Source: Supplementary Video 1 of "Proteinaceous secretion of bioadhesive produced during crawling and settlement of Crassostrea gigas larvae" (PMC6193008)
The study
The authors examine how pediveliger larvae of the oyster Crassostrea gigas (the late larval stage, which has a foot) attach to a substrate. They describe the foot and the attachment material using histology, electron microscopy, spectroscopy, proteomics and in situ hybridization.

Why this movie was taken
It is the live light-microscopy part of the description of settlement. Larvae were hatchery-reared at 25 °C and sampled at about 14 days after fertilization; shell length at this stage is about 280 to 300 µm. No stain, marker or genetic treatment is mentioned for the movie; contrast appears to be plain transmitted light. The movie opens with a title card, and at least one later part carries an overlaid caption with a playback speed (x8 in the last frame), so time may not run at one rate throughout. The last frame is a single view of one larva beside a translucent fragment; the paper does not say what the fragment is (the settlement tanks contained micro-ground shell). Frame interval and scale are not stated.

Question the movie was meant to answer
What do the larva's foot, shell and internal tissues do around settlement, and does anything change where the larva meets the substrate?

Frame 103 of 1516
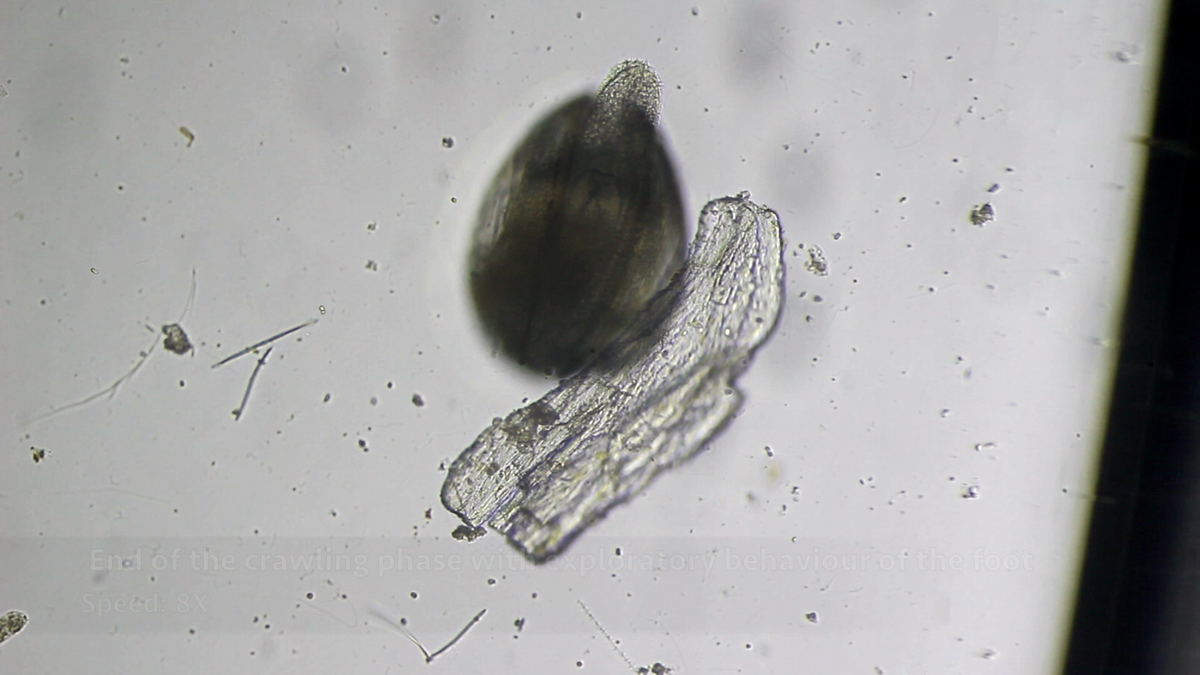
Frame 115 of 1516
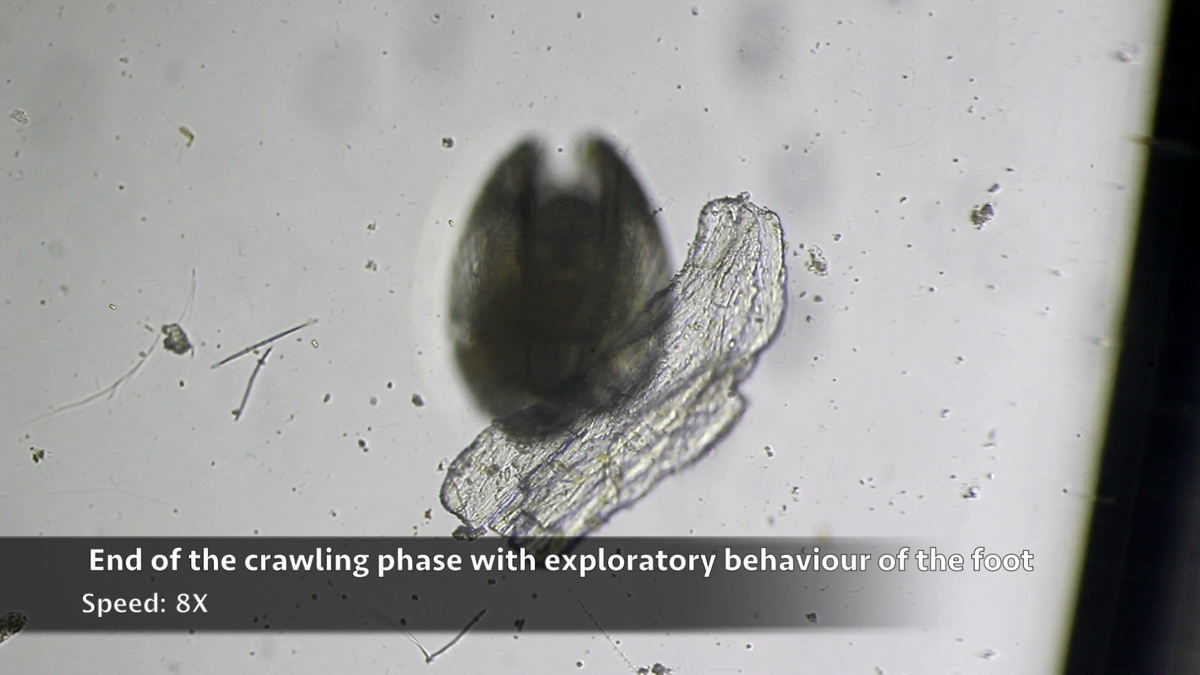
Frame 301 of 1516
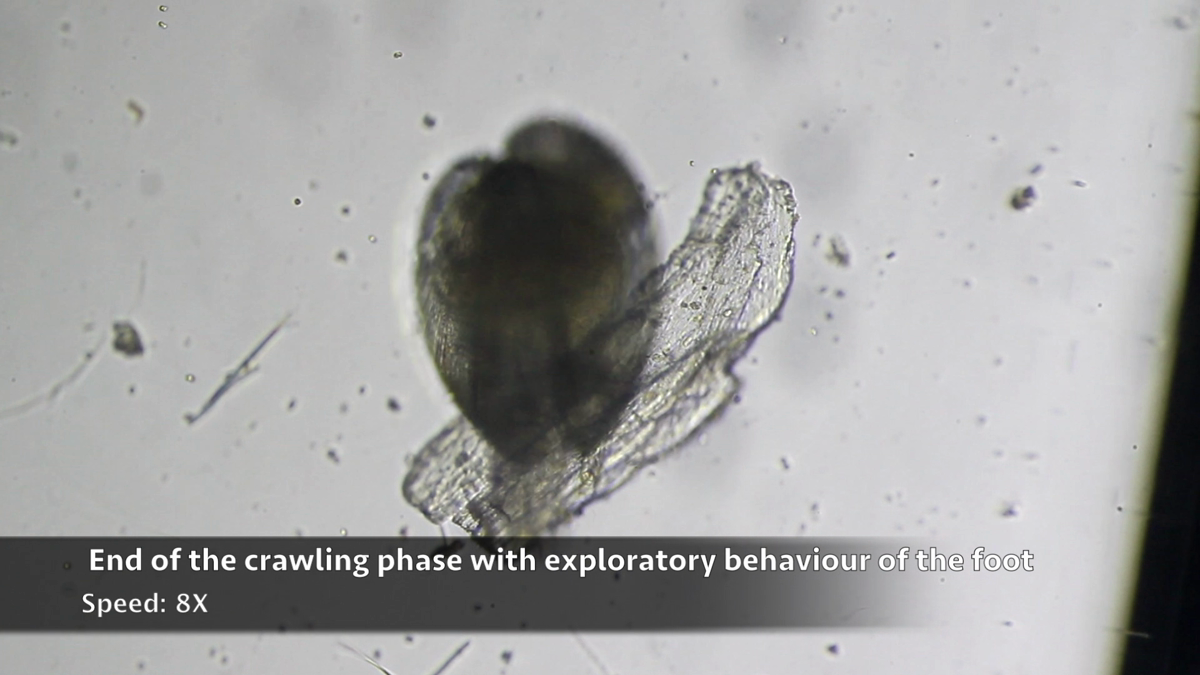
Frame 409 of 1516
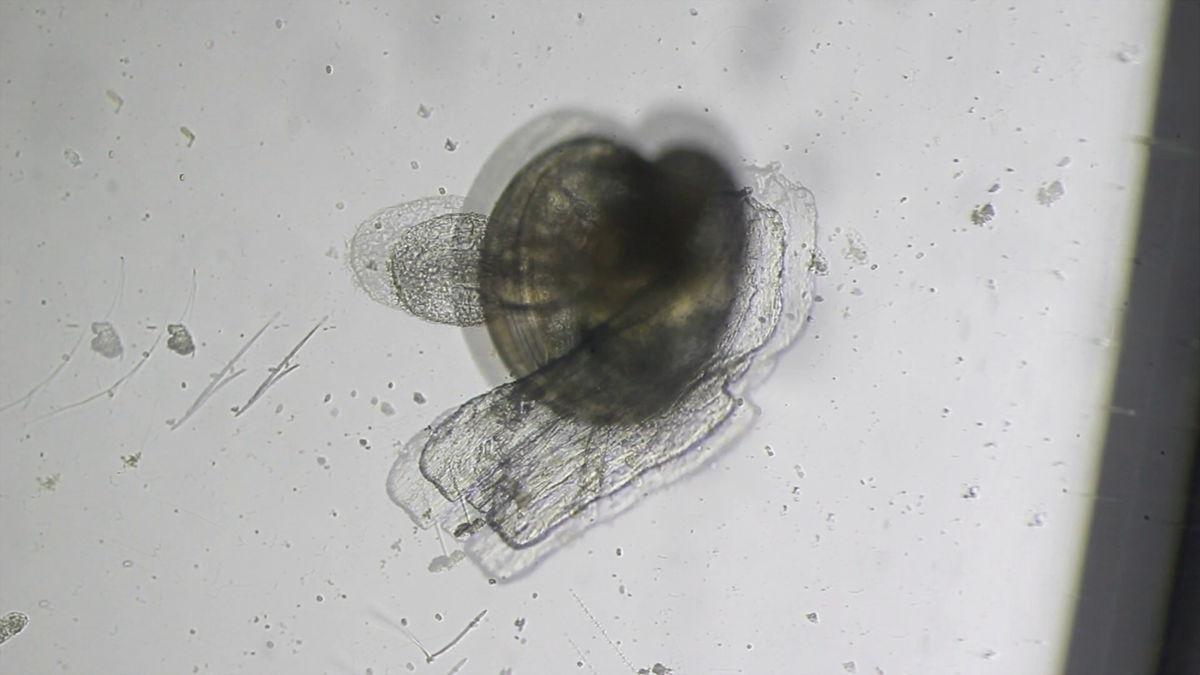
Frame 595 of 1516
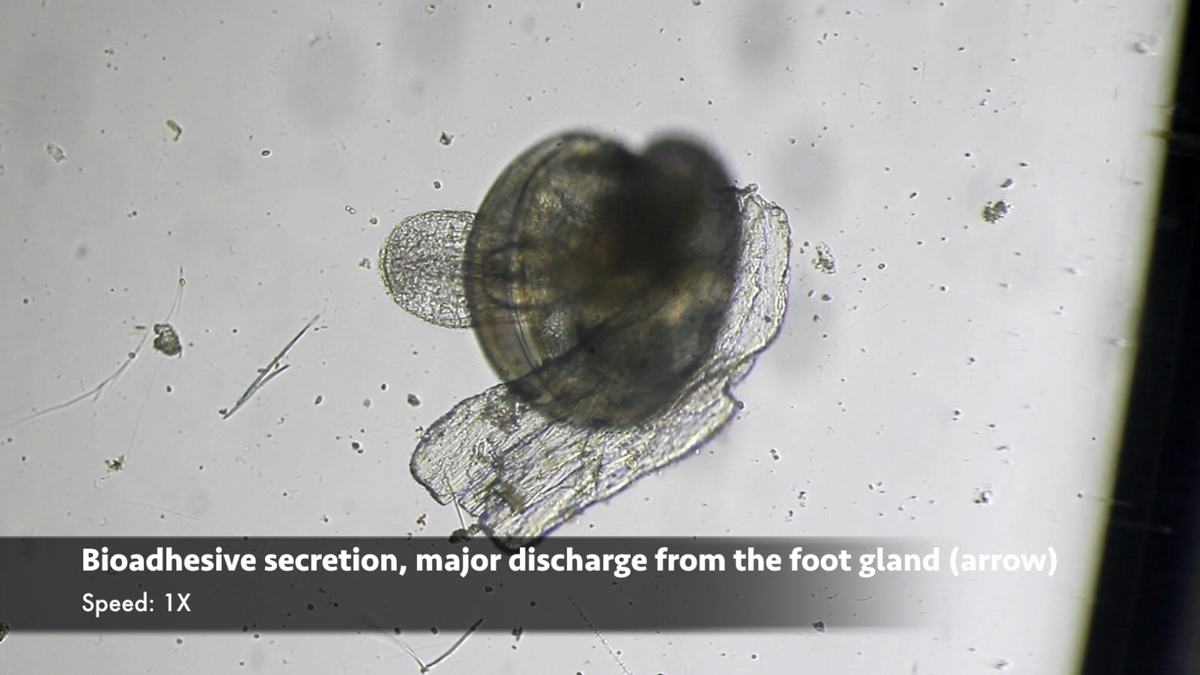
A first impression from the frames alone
A two-lobed, dark-rimmed body at the foot base is present until the arrowed event and is not recognisable afterwards. Seen: a rimmed arch or pair of pale lobes lies behind the foot in many views (about 103, 132, 174, 384, 426-468, 551-595, 677, 761-887). At about 929 a dark mass bulges from the gape at the arrow. From 971 on no such rimmed body is evident. This holds even at 1231-1348, when the valve again covers the foot base much as at 803-887; that region then shows straight strands and a brown granular patch. Inference: if the body were only a fold or heel of the foot pushed out by the roll, it should return as the shell rolls back. Its absence would fit a gland, duct or pouch that emptied or everted and stayed changed. Focus, tilt and the cut of unknown length at about 1069 are serious alternatives. The earlier notes treated the bulge as one event and did not ask whether the body came back.

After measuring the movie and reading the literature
Oyster larva's two-lobed foot bulge vanishes after gluing
In the one oyster larva filmed while it cements itself down, a two-lobed bulge at the base of the foot came back after each of six shell rolls, but after the single roll in which the authors mark glue discharge it flattened out and was not recognised again.

An oyster pediveliger glues itself down once, and the foot then disappears. In this movie of one larva, a two-lobed, dark-rimmed body sits at the foot base just inside the shell edge. The first reader said it is there until the authors' arrowed discharge and not afterwards. The pixels support that, for one event.

What cannot be tested comes first. Whether a gland emptied needs histology before and after discharge, z-stacks, and larvae that roll without gluing. None exists here, so cause is inference.

Before the event the body is seen in most sharp views. In the real-time section the shell rolls back six times, about every 60 frames, and the body is seen again after six of six (counted by eye; the automatic detector was poor). At 379 both lobes lie outside the shell on the foot, and they are covered again unharmed by 385. Rolling and exposure are therefore reversible.

The arrowed roll is different. From 892 to 937 the body crosses the margin as two dark, fuzzy lobes, then flattens into folds; by 1030-1054 only strands and a granular patch remain. I found no cut in this stretch; the dissolve comes at about 1069. When the shell again covers the foot base, best matched at 1240-1261, the dome is not there. The best template score is 0.67-0.90 in ten of ten windows before and 0.45-0.62 in eight of eight after. The margin is narrow, and a denser one-template run overlapped frame by frame. The rim also fades during pre-event rolls, and a smaller lobe of opposite curvature lies deeper in afterwards, so the structure may have been drawn in.

Frame 379 shows an outer fold. That fits the heel beside the byssus duct in Fig 2C, with the two-part gland behind it in Fig 3, although Fig 2C does not show two clear domes. So the reader's gland, duct or pouch idea is only partly supported, and the assumption that a mere heel must return does not hold: a heel could collapse or be pulled in. Muscle posture is a live rival.

The paper already says the gland contracts and discharges here. Figs 2, 3, 4 and 7 and the supplement do not show the repeated returns or the lasting loss. What is left as new is that contrast, six returns against one loss, in a single larva. Older Ostrea work that I could not read may describe it.

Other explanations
1. Muscle posture (about 0.4): the fold is pulled inward or turned out of view after attachment, without emptying. For: the foot is narrower later (by eye about 118 px at 763, about 81 px at 1240) and a rounded lobe sits deeper at 1225-1360. Against: before the event the body is visible with the foot short (205-247, 385), and flattening starts while the foot is still far out. Not excluded.
2. Roll, tilt or focus alone (about 0.1): against it are 6 of 6 returns, the exposure at 379, matched zoom, gap and sharpness at 1240-1261, and focus changes at 1276-1288 that show no such rim. For: the rim is also partly lost during pre-event rolls.
3. Change made during the cut at about 1069 (under 0.05): the body is already unrecognisable at 976-1054.
4. Extruded material rather than tissue (about 0.1): the fuzzy fringe at 919-940 may be secretion or cilia; rims and cleft persisting over hundreds of frames favour tissue.

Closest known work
PMC6193008 (opened, the source) is nearest: same larva, same event, gland contraction and discharge stated. Left as new: the visible two-lobed fold returning after 6 of 6 rolls and not after the 1 arrowed event, in one larva. PMC6337334 (opened by keyword): same species, adhesive stored in foot glands, foot lost within hours of settlement; transcriptome work, no live morphology. PMC10604817 (opened by keyword, a check, no match): nervous system of pediveligers. Cranfield's Ostrea edulis papers, cited by the source, are the likeliest earlier description of heel action and gland emptying; I could not read them, so prior description is not excluded. Eight searches gave nothing closer in open PMC titles and abstracts.

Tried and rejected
Cut at 1069 as the cause: rejected, loss precedes it. Roll alone: disfavoured by 6 of 6 returns and frame 379. Zoom: debris spacing at 1240-1261 lies between that at 439 and 763. One-template scores overlapped between periods, so I repeated with two templates and per-window maxima. Automatic roll detection was unreliable, so rolls were counted by eye. Automatic valve-gap readings failed in many late frames. A check returned no output and is not used.

